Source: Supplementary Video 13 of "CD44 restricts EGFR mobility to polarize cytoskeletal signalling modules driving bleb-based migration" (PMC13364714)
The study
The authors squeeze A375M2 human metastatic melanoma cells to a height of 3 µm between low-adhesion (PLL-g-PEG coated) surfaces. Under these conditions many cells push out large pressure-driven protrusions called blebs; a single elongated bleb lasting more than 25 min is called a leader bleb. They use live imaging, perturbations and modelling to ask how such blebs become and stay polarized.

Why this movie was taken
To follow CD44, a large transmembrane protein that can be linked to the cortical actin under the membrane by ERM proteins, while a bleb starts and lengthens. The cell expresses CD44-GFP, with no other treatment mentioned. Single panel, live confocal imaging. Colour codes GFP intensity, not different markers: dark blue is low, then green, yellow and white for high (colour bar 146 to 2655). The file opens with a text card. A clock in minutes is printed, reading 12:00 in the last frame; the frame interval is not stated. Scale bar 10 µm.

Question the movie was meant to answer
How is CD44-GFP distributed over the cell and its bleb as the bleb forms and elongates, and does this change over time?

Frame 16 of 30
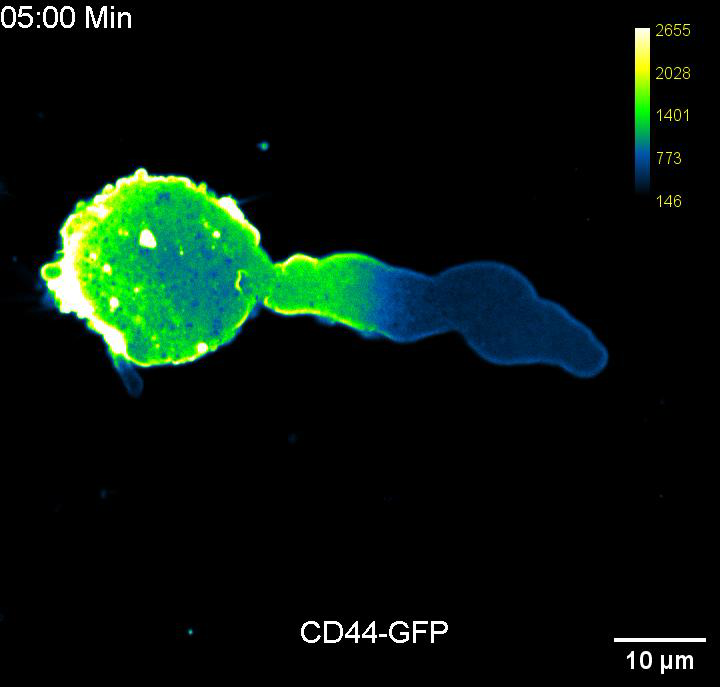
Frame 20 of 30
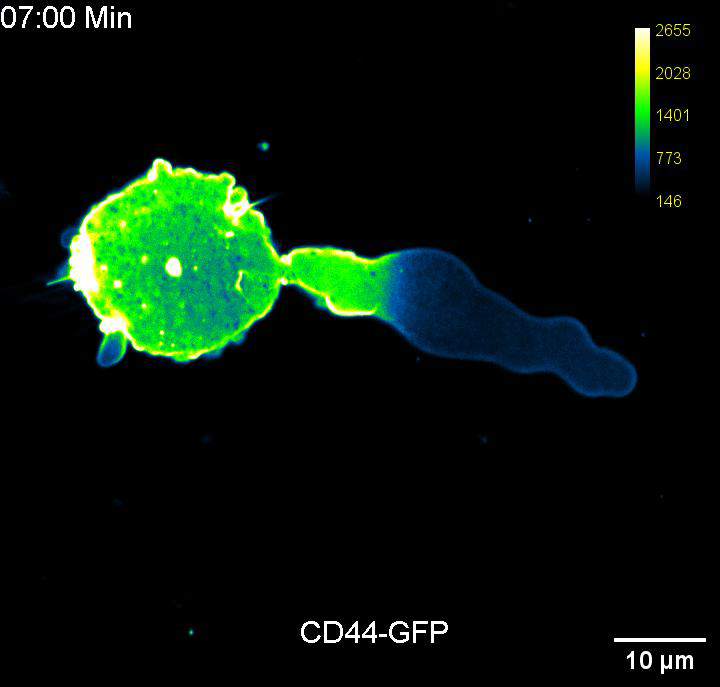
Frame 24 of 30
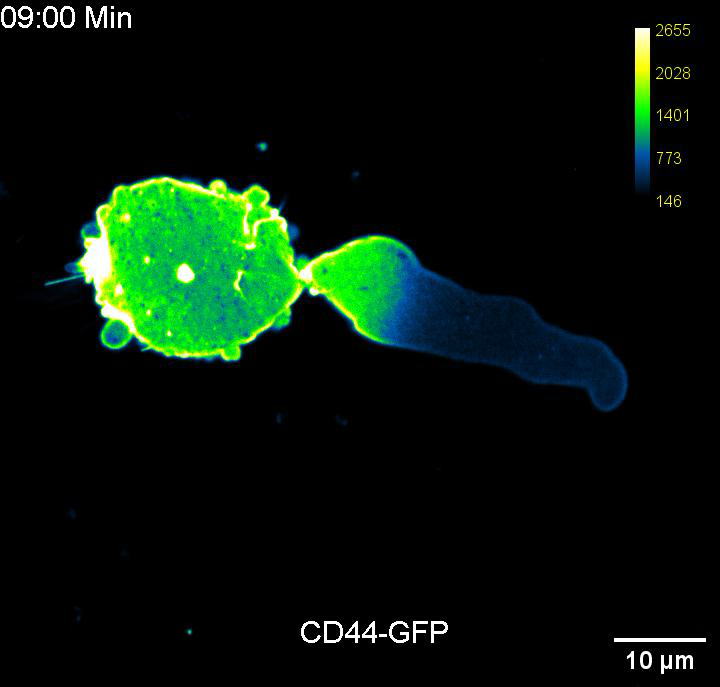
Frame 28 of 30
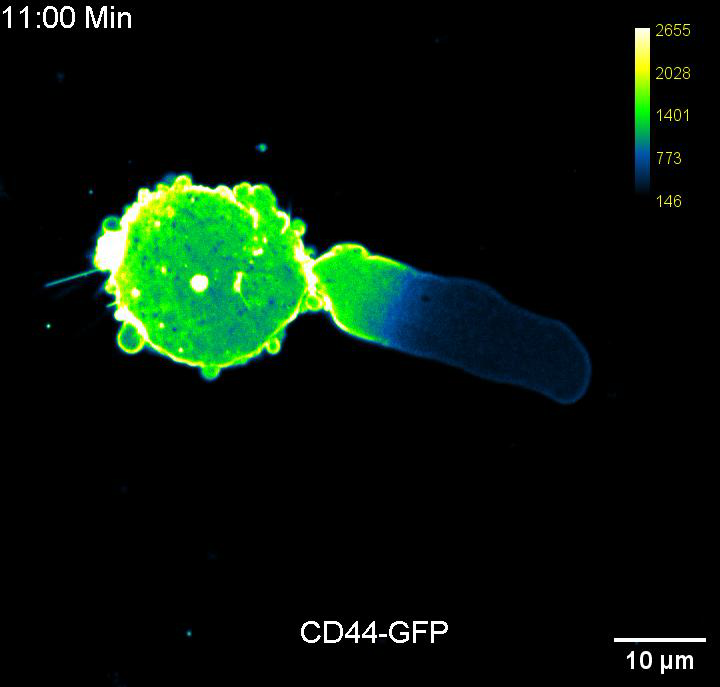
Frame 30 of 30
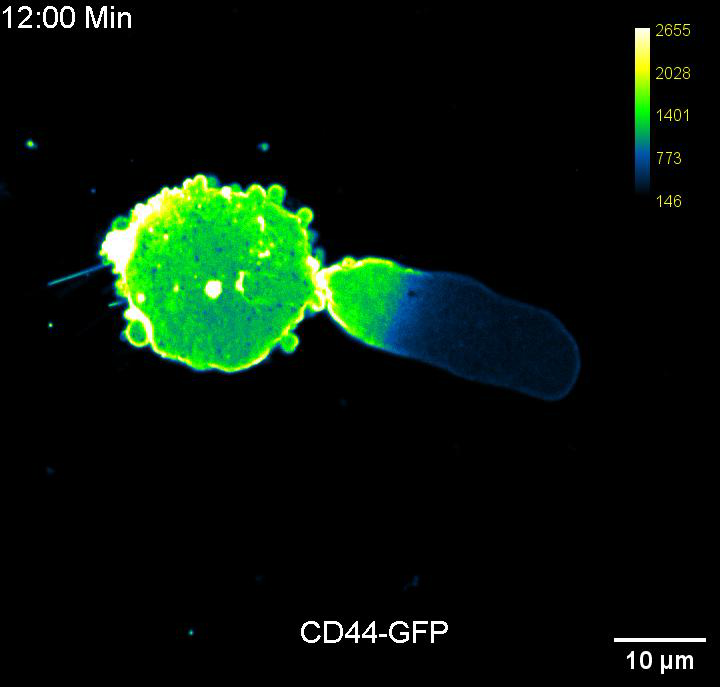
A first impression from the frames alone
A CD44 step stays in place while bleb shape, contents and the cell body all move. Seen: from 7:00 to 12:00 the step drifts only about 1-2 µm, while the swelling crosses it toward the body, a signal-poor spot passes from the dim into the bright side, and the body advances toward it. It outlasts the switch from elongation to retraction. Established: unrestrained diffusion smooths a step. Inference: the boundary is maintained by converging flow, a diffusion barrier, or CD44 held on denser proximal cortex. It is separate from the neck, so neck constriction alone does not place it. The spot may be an organelle, so it need not report membrane motion.

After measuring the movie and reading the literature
CD44 edge keeps its place as bleb retracts
In one squeezed melanoma cell, the edge of the CD44-rich zone stayed about a quarter of the way along the protrusion for eight minutes, while surface bulges swept through it toward the cell and the protrusion first grew and then shrank.

The reader's observation holds in the only CD44-GFP cell available (1 of 1). CD44 ends along the bleb in a ramp about 6-8 µm wide. From 7:00 to 12:00 the ramp drifts only 1-2 µm in the dish, although the neck advances 4.6 µm and the tip, after peaking at 8:00, falls back more than 7 µm. Bulges in the outline travel toward the body at about 3 µm/min and pass through it; one of two tracked dark spots does too. Still debris, unrepeated frames and a flat whole-cell signal argue against drift, splicing and bleaching.

'Stays in place' needs restating. From 4:00 on, the edge sits at 0.24-0.29 of neck-to-tip length. Neck advancing and tip retreating nearly cancel: a fixed fraction predicts 0.198 µm/min of drift and 0.194 is seen. Before 7:00 the edge did move in the dish while its fraction held. A patch of constant area fits about as well, and scaling was tested in no other cell.

The nearest repeat is EGFR in one control cell (Video 8): a step still at 12 µm for 114 s while actin streams through at 5-6 µm/min. Its amplitude shrinks meanwhile, so position holds but upkeep is not shown. A lipid-anchored marker in Video 9 has no step. For CD44, movement of cortex through the edge is inferred from outline and spot, which need not report actin or membrane.

The distal plateau halves with a flat whole-cell total. Net rearward movement up the gradient is the simplest reading, as the paper places the endocytic apparatus in the body. Yet the proximal pool gains more than the distal pool loses, then declines during retraction, and contrast stops growing at 8:00. Flux was not measured.

The cause is untested. I favour retention on basal ERM-linked cortex, helped by rearward drag, balanced by diffusion and forward membrane flow. Ezrin/moesin knockdown flattens CD44. Jasplakinolide leaves EGFR polarity unchanged, which speaks against drag, so static retention remains a serious rival.

The source paper, the nearest result, reports CD44 trapped at the base in this very event, as a normalised heat map ending at 8 min. It does not describe retraction, passage of features or distal loss there. A reviewer asked what drives EGFR back to the base. What is new is a kinematic property of a reported gradient, from one cell. The deciding test is CD44 photobleaching across the edge with F-actin imaged, with and without jasplakinolide, and a CD44 lacking its ERM site.

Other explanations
1. Static retention on a basal actin/ERM zone without drag (the paper's corral). For: EM knockdown, MPAct, jasplakinolide. Against: alone it does not explain the distal fall; slow capture by diffusion could. About 35%; overlaps the favoured view and is not excluded.
2. Diffusion barrier at a fixed line. Against, by analogy with EGFR: actin is continuous and moves at uniform speed across the EGFR step, and bleached EGFR spots at base and tip refill in seconds. A bleach at the CD44 edge itself was never done. About 5%.
3. Descriptions of where the edge lies, separate from cause: fixed fraction of length (SD/mean 5%), or a patch of constant projected area (76-95 µm2, CV 6%; area fraction 0.27-0.31). These two are not distinguishable in one cell.
4. Pinned to the substrate. Frames 20-30 cannot exclude it; frames 14-22 drift 0.65 µm/min in the lab while the fraction holds. Under 10%.
5. Set by distance from the neck. Neck-step distance falls 11.2 to 7.6 µm in frames 20-30; but in frames 14-22 neck distance (SD 0.49 µm) fits nearly as well as fraction (0.37). Weak overall.
6. Optical or membrane-area artefact. Total and area flat; CAAX flat in another cell and in Fig. 4i. No membrane marker was imaged in this cell. About 5%.

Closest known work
Nearest, opened: PMC13364714 (source). Same cell event and same CD44 trapping at the base. Left as new: the edge's near-constant place through retraction, the passage of features through it, and distal loss, all in one cell.
PMC4522647 (opened at matching passages): A375 leader blebs; Eps8 forms a base-high gradient while Eps8 and F-actin move rearward. Same idea of a standing gradient over flowing cortex, but an actin-binding protein, not a membrane protein step.
PMC10238861 (abstract only): PAR proteins advected by cortical flow; related physics, other system.
PMC4328143 (abstract only): stable-bleb cells with persistent polarity; no CD44 step in the abstract.
PMC7548125 (abstract only): CD44 tethered to spectrin as a picket fence; no moving bleb.
PMC10689845 (abstract only): membrane proteins polarised by partitioning without F-actin; different mechanism.
Four searches of open titles and abstracts found no report of a CD44 edge at fixed fractional bleb length.

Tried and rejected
Substrate pinning: not needed, fixed fraction predicts the lab drift. Bleaching as cause of distal dimming: total flat, with saturation as a caveat. Step placed where actin slows: in Video 8 speed is flat across the EGFR step, though the main-movie contour slows proximal to its step. Upper debris speck unusable (search window included the cell); lower one used. Tracking Video 10: bleb swings. Fraction of bleb length in Video 8: mask merged neighbours, no value obtained. Frame 15 tip mean is a mask outlier, ignored.

